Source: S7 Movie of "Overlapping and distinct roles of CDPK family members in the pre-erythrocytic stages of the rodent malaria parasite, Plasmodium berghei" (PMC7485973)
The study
The authors tag CDPK1, CDPK4 or CDPK5 with an auxin-inducible degron (AID-HA) in parasites expressing the auxin receptor OsTIR1, so that adding auxin (IAA) degrades the tagged kinase. They then test sporozoites and liver stages for effects on motility, host cell entry and exit.

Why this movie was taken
It is the vehicle control (1% ethanol, 90 min at room temperature, no IAA) for the CDPK5-aid-HA line, so the tagged kinase is not deliberately degraded. The sporozoites were dissected from mosquito salivary glands, spun onto an optical-bottom 96-well plate and filmed live at 37°C on a laser scanning confocal microscope (20X objective). Green is GFP expressed by the parasite as a fluorescent marker; it does not report calcium or the kinase. Single panel, one crescent-shaped sporozoite visible in the first and last frames. The methods state 90 frames at 1 Hz, about 90 s. No clock or scale bar is visible.

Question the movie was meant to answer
How does a sporozoite of this line behave on the substrate without IAA: does it move, and if so in what pattern?

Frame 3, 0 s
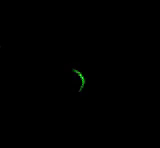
The system is a single salivary-gland sporozoite, the form a mosquito injects into skin, which must move by itself to reach a blood vessel and then a liver cell. In work on other Plasmodium sporozoites, the slender cell holds its curve through a cage of subpellicular microtubules beneath the pellicle. Micronemes at the apical end secrete adhesins such as TRAP, which grip the substrate. Myosin A, anchored in the inner membrane complex, drives short actin filaments coupled to these adhesins rearward, so the cell glides forward without changing shape. On flat surfaces its curvature usually turns this gliding into circles, at roughly 1–2 µm/s. Calcium signals promote microneme secretion, and CDPKs are among the kinases that relay them. Without IAA, CDPK5-aid-HA should remain largely intact here, so this parasite shows the baseline against which depletion can be judged.

For now, the sporozoite is an intact, smoothly bent crescent. GFP extends along most of its length, brightest through the thicker middle and fading toward both tapered ends, which suggests that the cell has kept its cytoplasm. Its flat, arched profile fits a parasite lying along the substrate, but one frame cannot show whether it is firmly attached, which end is apical, or whether it is moving.

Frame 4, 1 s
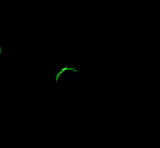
The sporozoite glides forward along its own curve, swinging roughly a quarter turn around a nearly unchanged centre and keeping its crescent bend. Its tail now overlaps the stretch where its front lay before, as expected if the whole body follows one adherent track; passive drift would not easily keep it on that circle. The front is probably the apical end, since sporozoites normally glide apex first.

Underneath, myosin A is probably pulling actin-coupled adhesins rearward while new adhesin contacts form in front and old ones release behind, so motor and adhesion turnover appear to work in this vehicle control. The advance is most of a body length, about 8–10 µm for a typical sporozoite, well above the usual 1–2 µm/s, so the real interval is probably longer than the labelled 1 s. A step this large also leaves some doubt about direction.

A second GFP-positive body, possibly another sporozoite, is showing more of itself at the field edge.

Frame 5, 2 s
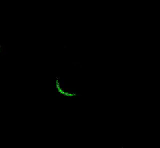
The sporozoite keeps gliding around the same circle, advancing about another body length, roughly a third of a turn. Its rear now sits where its front tip was a moment ago, and its crescent bend is largely kept. A second step in the same sense makes continuous one-way circling the simplest reading and eases the earlier doubt about direction: counterclockwise as displayed. Plasmodium sporozoites in other studies also strongly favour one turning sense, attributed to built-in asymmetry of the cell.

Staying on one track suggests that adhesion is balanced: contacts at the front grip as those at the rear let go, so the cell neither stalls, pivots on one end nor floats away. Myosin A is probably still pulling adhesin-linked actin rearward, with continuing adhesin secretion supplying new grip. The similar large step again suggests an interval longer than 1 s.

The second body at the field edge has nearly vanished, so it may have moved out of view or focus.

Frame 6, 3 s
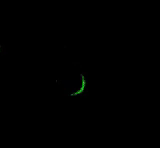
The sporozoite sustains its circular glide, advancing another quarter turn or slightly more in the same sense. Its tail now lies where its front tip was, and the front has climbed the next part of the arc. With the earlier steps, it has covered most of a lap around nearly the same centre, so this is persistent circling rather than brief flexing or pivoting.

Similar step sizes suggest fairly steady traction, although short stick-slip pauses between frames would be missed. To keep going, the rear must release as readily as the front grips; in other sporozoite work, a rhomboid-type protease cuts TRAP-family adhesins from the surface, and this probably helps here. The bend looks a little tighter in the rear half, perhaps slight elastic flexing under uneven adhesion, though the cell is only a few pixels wide.

This vehicle-treated parasite is thus motile, but that alone does not show whether gliding needs CDPK5.

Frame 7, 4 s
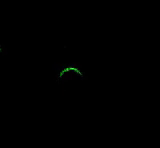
The sporozoite keeps gliding counterclockwise, advancing about another body length, close to a third of a turn. Its tapered tail now lies where its front tip was, while the front has crossed the far side of the circle and started down the next part of the arc. With the earlier steps, this makes about one and a fifth laps around nearly the same centre. Adhesion and motor force have therefore stayed coupled all the way round, with no sign of stalling, detachment or reversal between sampled positions.

The body is now a more even arch, and the tighter rear bend has gone. If that bend was real, the cell flexed and recovered, as expected if the microtubule-supported pellicle springs back once a lagging rear contact lets go; such contacts are not visible here.

The faint GFP-positive body at the field edge shows again, so its earlier near-disappearance was not a lasting departure.

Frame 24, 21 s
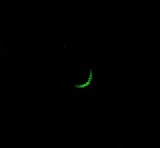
The sporozoite is still gliding counterclockwise, having covered about four and a half more laps since 4 s. Its laps have lengthened slightly, from about 3.3 frames at the start to nearly 4, partly because its steps were about a seventh shorter from roughly 8 to 18 s. That is a modest slowing, not a stall; one picture is repeated near 18 s, but the step after it is twice as long. Continued gliding requires ongoing adhesin supply and contact release as well as myosin A force, so these have probably kept pace in this vehicle control.

The circle has shifted by about half a body length since 4 s. Part of this was a slow drift, with a faint speck staying put, so the parasite's track probably wandered rather than the stage. The rest came as a jump of about a third of a body length around 16–20 s. During that jump the body opened out into its straightest shape so far, with a radius of curvature about 40% larger than usual, and by 21 s it has regained the bend it had in the first laps. Track and shape thus changed together, as if a contact slipped or let go late and the elastic, microtubule-braced pellicle flexed and then sprang back.

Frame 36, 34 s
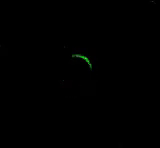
The sporozoite keeps circling counterclockwise at about the same pace, in fairly even steps and a little under four frames per lap. It has completed a little over three more laps since 21 s without stalling or reversing. The drift seen earlier has not continued: the centre of the circle lies within about a tenth of a body length of where it was just after 21 s, so grip and release are probably now well balanced around each lap.

The body is beginning to ride more open. Its bend at 21 s matched that of the first laps, but over the last few frames the arch has become flatter and the circle it follows slightly wider. Since the parasite's own curve normally sets the circle it follows, the two would be expected to widen together. What relaxes the curve is not visible; a small change in how much of the flank is gripping the substrate is one possibility.

Faint signal at another field edge may be a second parasite.

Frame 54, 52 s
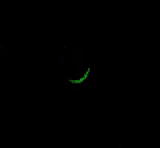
The sporozoite is still circling counterclockwise at just under four frames per lap, having covered about four and a half more laps since 34 s with no sign of fatigue. It advances about nine-tenths of a body length per frame, as it did at the start. Sustaining this takes steady ATP for myosin A and continued adhesin turnover, and the retained GFP fits an intact cell.

The parasite has settled into a wider, flatter shape: its body stays more open than in the first laps, and its circle has grown from about half to about six-tenths of a body length in radius. Forward speed has held while curvature relaxed, so propulsion and steering need not change together.

The centre stayed within about a tenth of a body length for most of this time, but the latest lap did not close exactly. The body now crosses the same part of the track inside its position one lap earlier, by roughly a fifth of a body length, so grip or release probably varied on this last lap.

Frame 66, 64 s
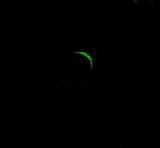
The sporozoite glides counterclockwise for a little over two more laps between 52 and 61 s, in steps of about a body length and at the same pace as before. Adhesion and motor force therefore remain coupled well into this vehicle control. From 61 to 64 s the recording repeats earlier pictures, so the apparent three-frame lap is not faster gliding and says nothing new about the cell.

The circle itself moved. Over the lap just after 52 s its centre shifted by about a quarter of a body length, then came partly back and settled by 61 s. An episode like this, between stretches of steady circling, is what a brief loss or late release of a contact would produce, although the contacts are not visible and a small movement of the plate cannot be ruled out. The body is slightly more bent again than around 40–50 s, and its circle is a little tighter, so the opening of the crescent was at least partly reversible.

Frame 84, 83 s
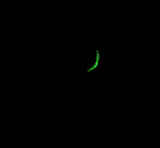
The sporozoite is still circling counterclockwise, having made nearly five more laps since 64 s, so late in this vehicle control its adhesion, myosin A traction and rear release remain coupled. The latest lap takes slightly more than four frames, in steps of about nine-tenths of a body length with no stall or reversal; one picture repeated near 76 s is followed by a double step.

A second crescent-shaped sporozoite briefly crosses the far corner of the field at about 65 s. A frame later only one end remains in view, and then it is gone. It moved in and out at a similar pace, so it is probably gliding too, and motility may not be confined to the central cell.

The circle has wandered again, by about a third of a body length, mostly between about 72 and 80 s, and has widened slightly. Uneven grip or release between laps would probably do this; the faint speck is now too dim to exclude a small movement of the plate. The body is more sharply bent in its rear half than its front, as it is in most laps, so this looks more like a standing feature of the gliding cell than a new flex.

Circular gliding is thus this line's pattern without IAA, at least in this one cell.

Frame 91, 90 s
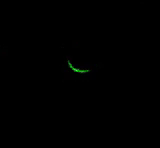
The sporozoite is still circling counterclockwise as the movie ends, so adhesion, myosin A traction and rear release remain coupled to the last frame. It adds about one and two-thirds laps after 83 s, in even steps of roughly nine-tenths of a body length with no stall or reversal.

After its last four frames the parasite falls slightly short of a full lap and lies about a tenth of a body length inside its earlier track. The shortfall is not fatigue: its forward speed matches that of the first laps, but the circle is now nearly a fifth wider, so a lap takes about 4.1 frames instead of 3.3. The body likewise remains flatter than at the start, with its front half straighter than its rear, and the preserved GFP fits an intact cell.

This vehicle-treated sporozoite therefore shows persistent one-way circular gliding. Its true speed stays uncertain because the frame interval is doubtful. Whether gliding needs CDPK5 can be judged only against IAA-treated parasites, preferably many cells.

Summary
A Plasmodium sporozoite glides by secreting adhesins that grip the substrate and using myosin A to pull them rearward through actin, then releasing them at the back. Its microtubule-braced curve turns this into circles. That machinery is known from other work; only GFP-filled cell shape and position are visible here.

The parasite circles counterclockwise as displayed from start to end, making about 22–23 laps with no stall or reversal. It advances about nine-tenths of a body length per frame throughout, apart from a modest slowing around 8–18 s. Pictures are repeated near 18 s, from 61 to 64 s and near 76 s; these are recording faults, not pauses or bursts of speed.

Lap time lengthens from about 3.3 to 4.1 frames because the circle widens by nearly a fifth while speed holds. The circle also moves: it drifts before about 16 s, jumps at 16–20 s, stays nearly put to about 50 s, then shifts just after 52 s and again around 72–80 s. The total is about one body length. A second crescent crosses the field corner at about 65 s.

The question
Without IAA, this sporozoite moves by persistent, one-way circular gliding. The movie answers this clearly for one cell. Counterclockwise turning also predominates in other work: 75% of wild-type P. berghei sporozoites in Matrigel against 9% clockwise (PMC3402405). The study's vehicle controls for OsTIR1 and CDPK1-aid-HA show sporozoites turning the same way by a similar angle per frame, whereas in the IAA-treated CDPK5-aid-HA movie the central cell stays near one place and I saw no comparable circling. That contrast fits a need for CDPK5, but these are a few cells, some out of focus, and nothing here reports the kinase itself.

Speed is only partly answered. Nine-tenths of a body length is about 10 µm for a typical sporozoite, so 1 Hz would mean about 10 µm/s, against 1–2 µm/s on glass (PMC12884444). The true interval between frames is therefore probably several seconds, and the same large steps in the sister controls point to how the movies were made rather than to an unusual cell.

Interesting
First, the circle shifts in episodes rather than steadily. The jump at 16–20 s coincides with the body opening into its straightest shape, as if a contact slipped or released late. I am confident of the shifts, less so of their cause; small plate movement cannot be excluded for the later ones. Reflection interference or traction-force imaging could show whether contacts slip.

Second, speed and steering separate. The crescent and its circle become more open after about 34 s, partly recover around 60 s and open again, while distance per frame hardly changes. Perhaps the amount of flank in contact sets curvature without changing motor output. I am moderately sure of the pattern, since the cell is few pixels wide and tilt could mimic bending. Faster, higher-magnification 3D imaging with labelled microtubules would test it.

Third, the rear half is usually more bent than the front. This may be built into the cell or reflect drag from rear contacts. Confidence is low to moderate. Comparing the same cells gliding and at rest, with timestamps and at 10 Hz or faster, could separate the two.

